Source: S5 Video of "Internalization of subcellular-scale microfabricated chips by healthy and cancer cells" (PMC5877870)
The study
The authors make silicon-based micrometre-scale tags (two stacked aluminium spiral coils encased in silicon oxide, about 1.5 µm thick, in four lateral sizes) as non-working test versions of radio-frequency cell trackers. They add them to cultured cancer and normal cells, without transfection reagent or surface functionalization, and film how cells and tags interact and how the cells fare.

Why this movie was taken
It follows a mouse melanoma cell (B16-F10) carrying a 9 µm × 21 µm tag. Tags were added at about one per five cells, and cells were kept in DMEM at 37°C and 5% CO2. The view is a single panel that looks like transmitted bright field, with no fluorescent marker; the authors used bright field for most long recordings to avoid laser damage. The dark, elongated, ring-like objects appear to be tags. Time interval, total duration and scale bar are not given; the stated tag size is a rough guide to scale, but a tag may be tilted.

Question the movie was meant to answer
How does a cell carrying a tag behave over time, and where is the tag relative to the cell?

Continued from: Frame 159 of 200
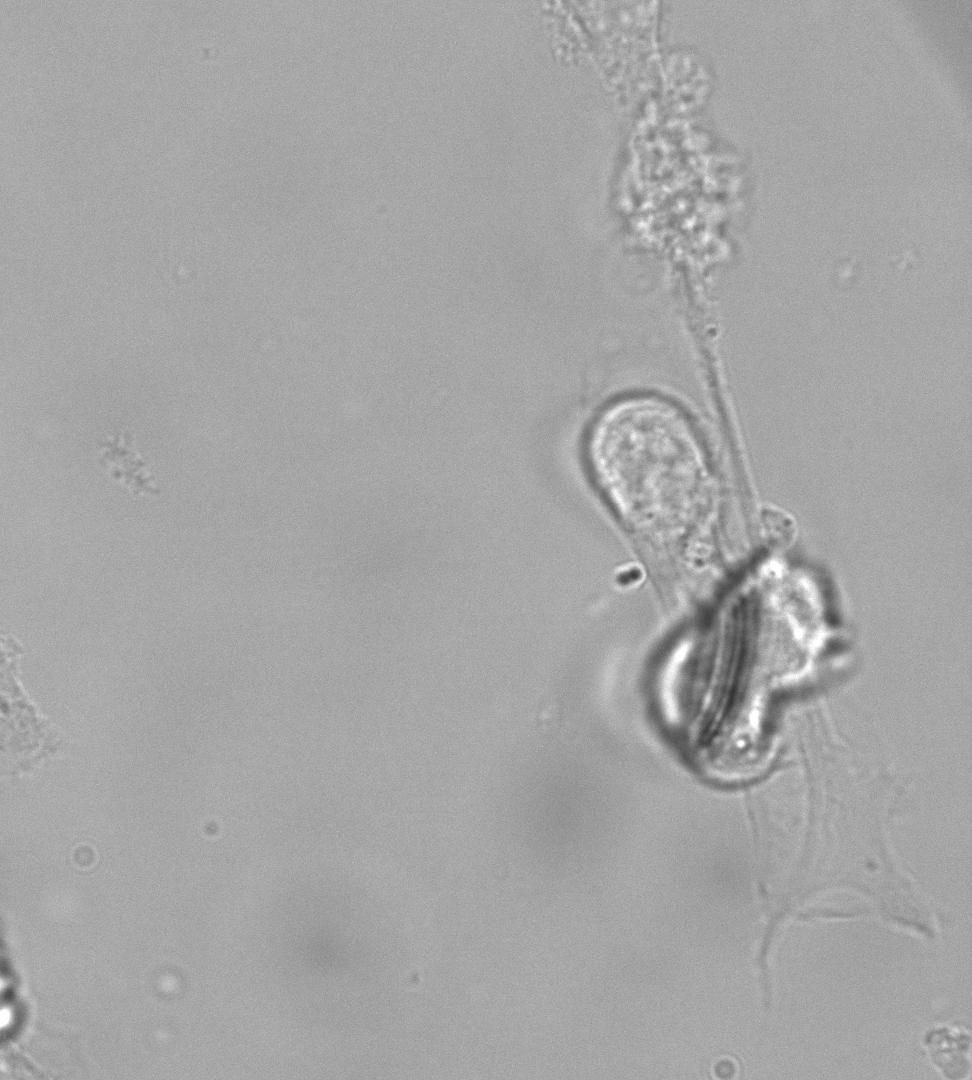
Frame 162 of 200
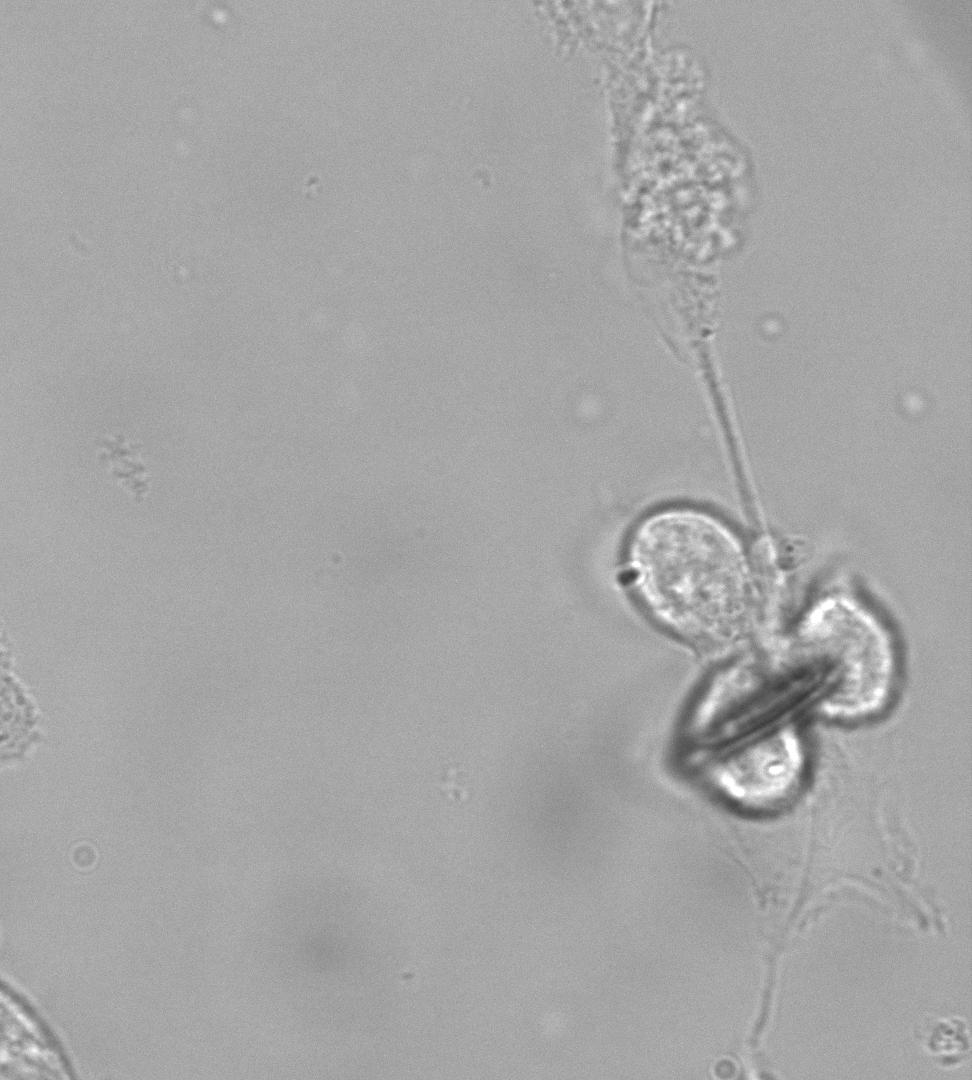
The carrier's cleavage advances, which makes mitosis more likely than death-related blebbing: the indentation deepens and a second one forms opposite, leaving two refractive lobes joined by a neck. A RhoA-driven actomyosin ring probably constricts it, as inferred for the neighbour. A bulge at the larger lobe's far end appears and withdraws, fitting transient polar blebbing. No chromosomes are resolved and the lobes remain joined.

The tag turns about 40°, mostly early, and shifts about 0.3 lengths (6–7 µm), ending nearly edge-on and running through the neck. Most of it lies in the larger lobe, with one end in the smaller. The furrow may have rotated this rigid plate toward the division axis. The cortex comes to a point around its other end, further favouring engulfment; whether the plate will obstruct final closure is unresolved.

The untagged daughter advances about 12 µm, shortening and rounding against the carrier and reaching the stationary particle. The thin sheet beyond the carrier narrows toward a lengthening strand, probably retracting.

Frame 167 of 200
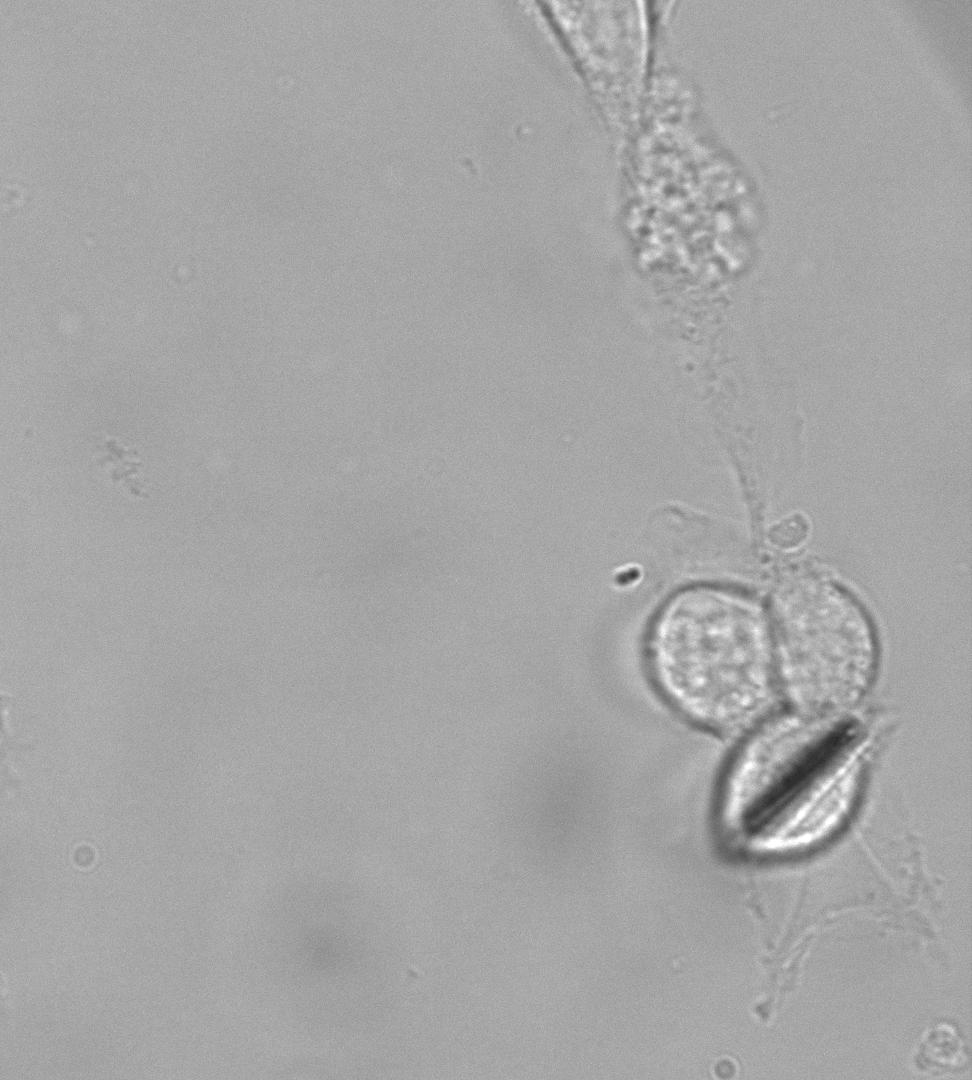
The carrier completes visible cleavage and passes its tag whole to one daughter, so its earlier blebbing was mitotic rather than death-related. The tag-free lobe soon loses its refractive rim and softens, while the other stays rounded and moves away. The tag shifts about half its length (roughly 10 µm) with that lobe and turns about 10°, its end leaving the neck early. It thus did not block furrow closure, although abscission is unresolved.

The tagged daughter fills out around the plate, and its pointed corner blunts. The tag now lies edge-on with cytoplasm on both sides, further favouring engulfment. The tag-free daughter probably flattens first as adhesion resumes; the neighbour's untagged daughters also re-spread out of step, so the delay need not be due to the tag.

The untagged cell beside them leaves the stationary particle and presses against the tag-free daughter. A thin sheet of uncertain ownership emerges behind it, and the neighbour's process re-spreads at its base, suggesting renewed protrusion. The strand beyond the carrier shortens early, as retraction would produce.

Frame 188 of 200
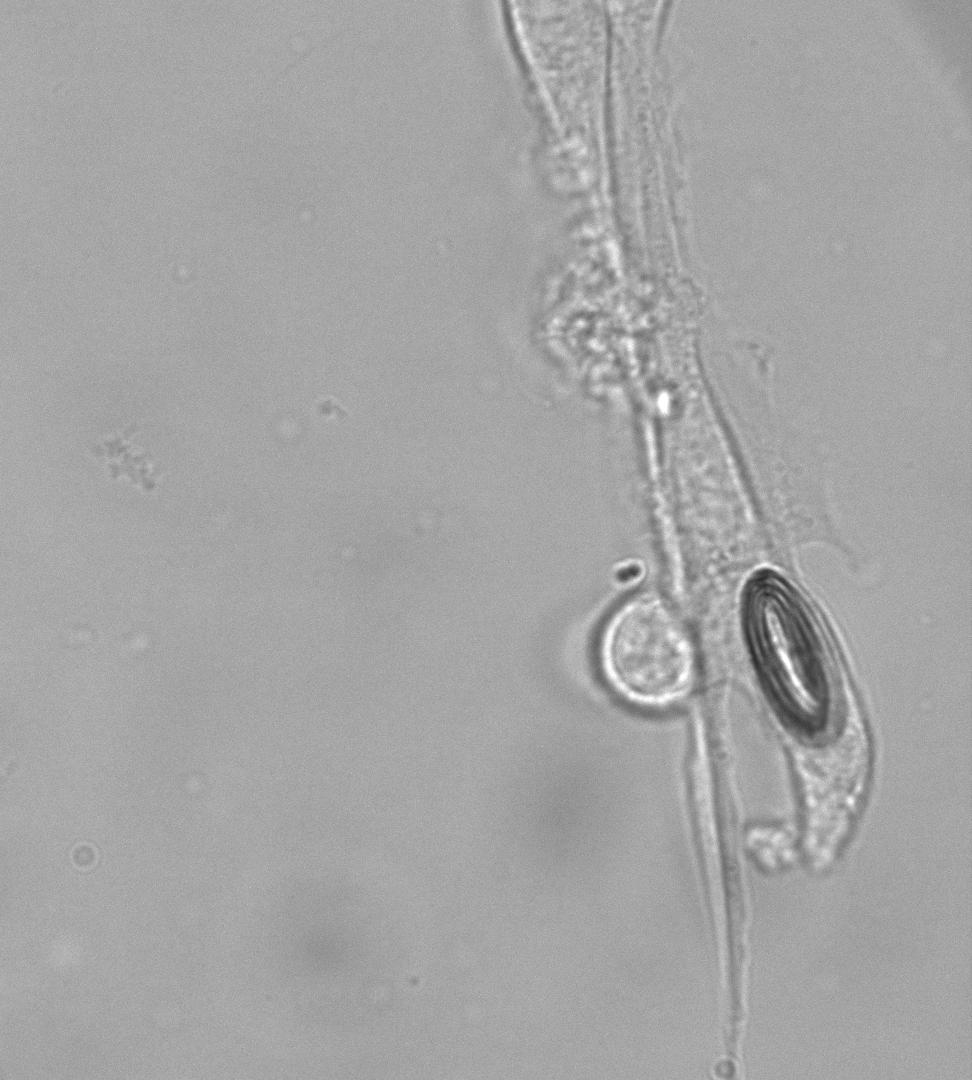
The tagged daughter recovers from division: it re-spreads, polarises and migrates with its tag. It first stays rounded with a refractive rim, then flattens into a long taper, probably as integrin adhesions re-form. It next moves back toward its sister, and the taper recoils into a blunt rear, fitting adhesion release under actomyosin tension. The tail had caught a granular clump of debris that had lain on the dish since the start, and the recoil drags it along, which gives the rear its hooked look.

The tag moves away about 0.55 of its length, drifts partly back, then returns with the body about 0.8 lengths (roughly 17 µm), ending at the leading side. It turns about 70° and rolls to show its broad face as the cell flattens, then swings back 10–15°. Cell outline surrounded it completely while rounded, the strongest support yet for engulfment.

The tag-free sister elongates along the neighbour's process, so both daughters appear viable. The untagged cell beside it becomes teardrop-shaped, then a smaller round body; detachment or early death is possible. Long thin processes of unclear ownership extend past it. The neighbour's tapered body lies beyond the blebbed granular mass and its process draws into a taut, straight strand, so its brief re-spreading did not last.

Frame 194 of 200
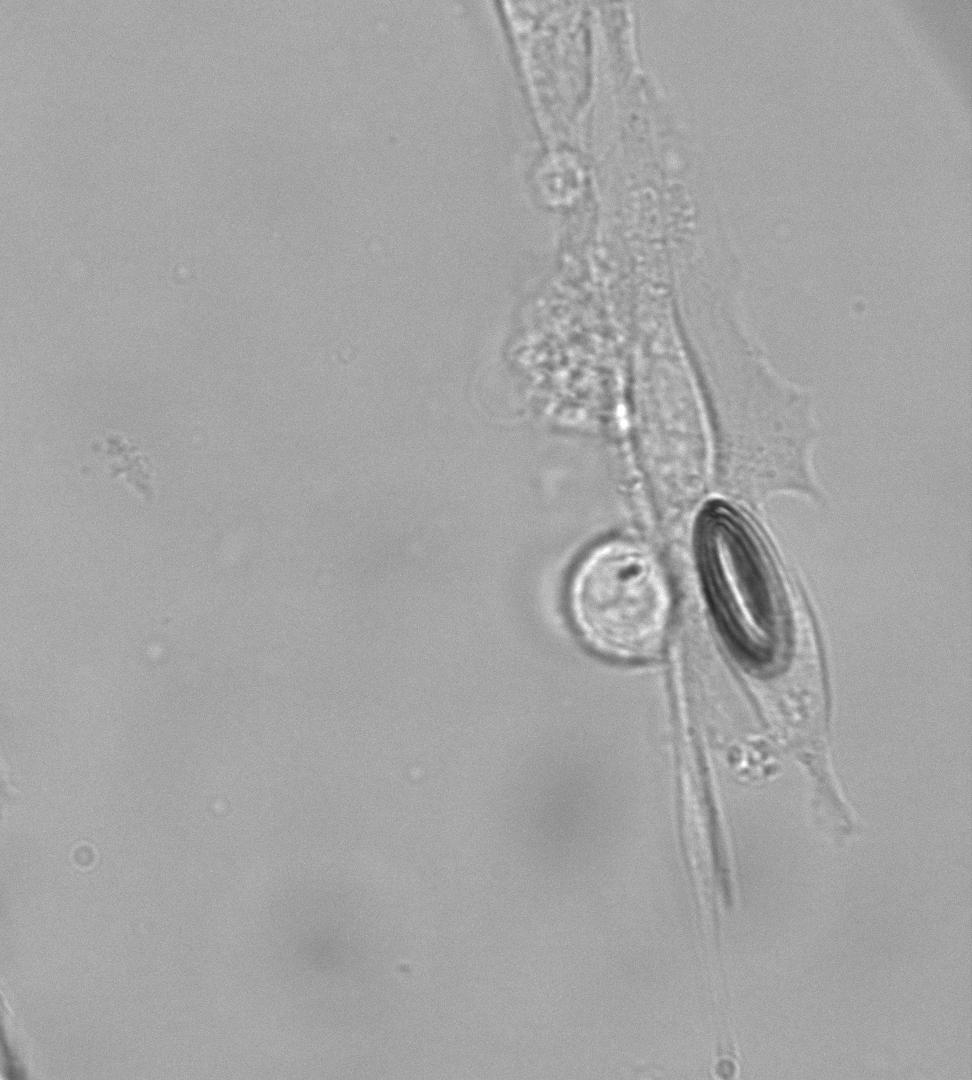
The tagged daughter keeps its direction and follows its sister, bringing its rear up behind it. Its blunt rear smooths and flattens into a body with a short, pointed tail, while the debris clump its tail had picked up keeps pace beside it. Something outside the cell can thus be towed, so travelling together does not by itself prove that the tag is internal. A thin sheet ahead of the tag lengthens into a spike, then broadens into a scalloped edge. Actin-driven spreading between adhesion points would explain this shape, but the sheet could belong to the sister.

The tag travels steadily about 0.45 of its length (roughly 9 µm) and barely turns, so carriage is calm when the cell neither recoils nor rounds.

The long process beside it shortens by roughly 18 µm, leaving a fine thread that is probably a retraction fibre. The small round cell moves about 6–7 µm the same way, passing over the stationary particle. It is therefore probably still attached and perhaps pulled along, rather than floating free, though its viability is uncertain. The blebbed granular mass broadens but does not spread as a living cell would, which fits a dying cell.

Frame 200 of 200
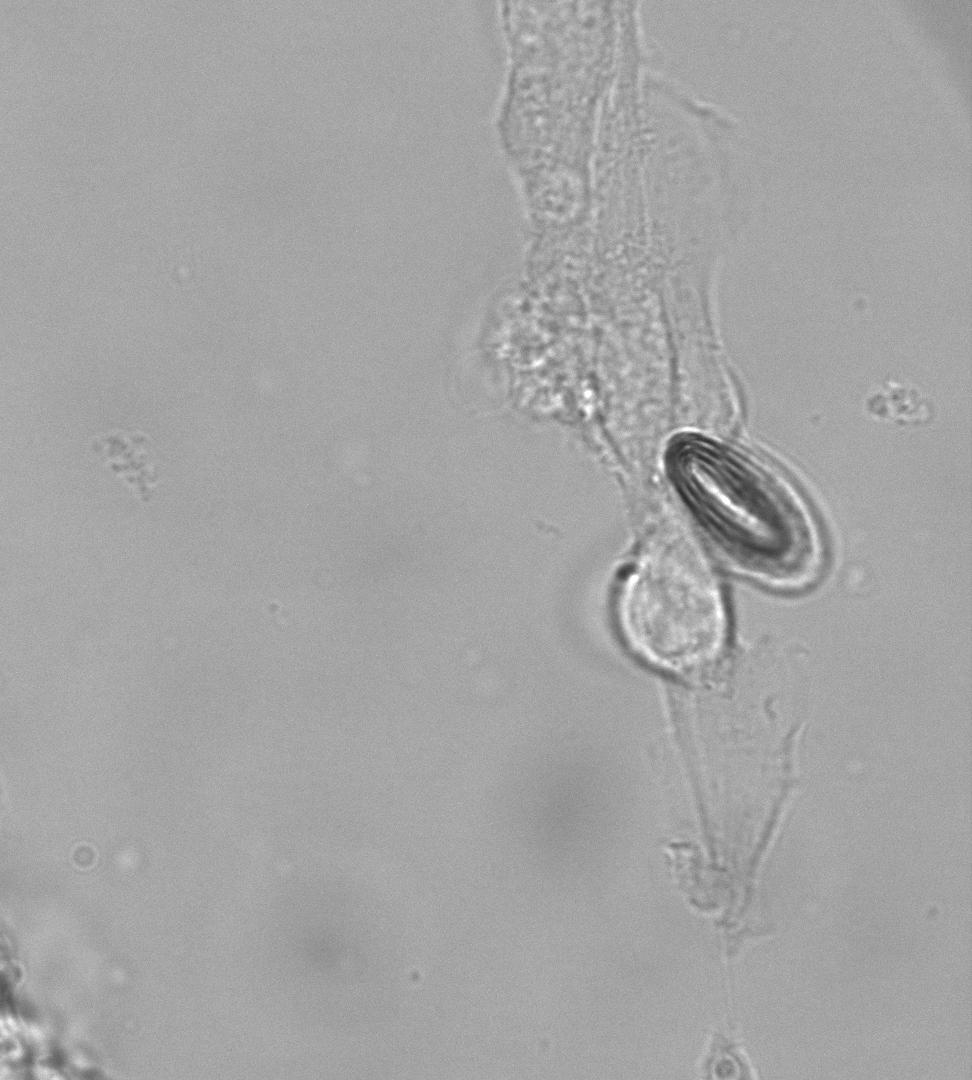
The tagged daughter creeps, then pulls in its rear sharply. Its tail holds for about half the interval, then recoils to a blunt end and finally to a smooth, refractive outline fitted closely around the plate. Adhesion release under actomyosin tension probably drives this; mitotic rounding so soon after division is unlikely. The tag shifts about 0.45 of its length (roughly 10 µm), nearly all during the recoil, and turns about 25°. The smooth outline again strengthens the case for engulfment, which optical sections would have to prove.

The scalloped sheet narrows to a taper pointing rearward past the tag, then withdraws, so it was probably the sister's. The debris clump comes loose from the daughter's rear and wanders off in changing directions, while the tag stays with the cell. The cell thus holds its tag more firmly than debris stuck to its surface, as engulfment would predict.

The small round cell slides off the stationary particle and becomes pear-shaped as the process beside it fans into a thin, ruffled sheet. If the sheet is its own, it is alive and re-spreading, but the overlap hides ownership.

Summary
The melanoma cell migrates by pushing out a ruffling, probably actin-driven lamella, then hauling in its rear as adhesions yield to contraction. The carrier completed one such step by frame 14, then repeatedly swapped front and rear (by frames 39, 56, 74, 87, 102 and 149), and snapped a strand tying it to a neighbour by frame 67. The tag travelled with it throughout, mostly beside the granular cell body, leading or trailing as polarity changed. Many of its largest jumps and turns came with rear recoils, others as the cell squeezed past a neighbour or cleaved.

An untagged neighbour divided from about frame 77. The carrier rounded and began cleaving by frame 159; by frame 167 two lobes had separated visibly, with the whole tag in one. Its tagged daughter re-spread and migrated by frame 188, then recoiled around the plate by frame 200. Chromosomes and abscission were never resolved, and the frame interval is unknown, so no rates can be given.

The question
The movie answers it partly. Behaviour is clear: a tag-carrying cell spreads, migrates, repolarises and divides, and its tagged daughter migrates again (frames 14, 63, 102, 159–167, 188). The tag stays with the cell, usually between body and lamella or at the rear flank, while a particle on the dish stays put (frames 14, 56, 149).

Location inside the cell is only strongly suggested. The plate stands nearly on edge within a shared outline (frames 149–167), and cell outline surrounds it in the rounded daughter (before frame 188) and again at frame 200. Bright field cannot exclude tight surface wrapping. Travelling together is not proof: the tagged daughter's tail also towed a clump of dish debris (by frame 188), though it lost the clump by frame 200 and kept the tag. One lineage also cannot show whether the tag slows cells.

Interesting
1. The plate turned into the cleavage neck, yet one daughter took it whole (frames 159–167). The furrow may reorient and expel rigid cargo; alternatively, the plate may bias the division axis. The inheritance is clear, the mechanism a guess. Imaging myosin II and chromosomes in many tagged divisions, with different tag sizes, would test this.

2. The tag kept its side of the cell body through early reversals (frames 39–56), but often swung during recoils. It may be caught in cytoskeleton around the nucleus and report internal torque. I am moderately sure of the pattern, not the cause. Tracking tag and labelled nucleus in three dimensions, with and without blebbistatin or nocodazole, would help.

3. The tag-free daughter softened and flattened before its tagged sister (frames 167–188). Cargo could delay re-spreading, but the untagged neighbour's daughters also spread out of step (frame 121), so confidence is low. Timing re-spreading in many tagged and untagged sister pairs would decide.

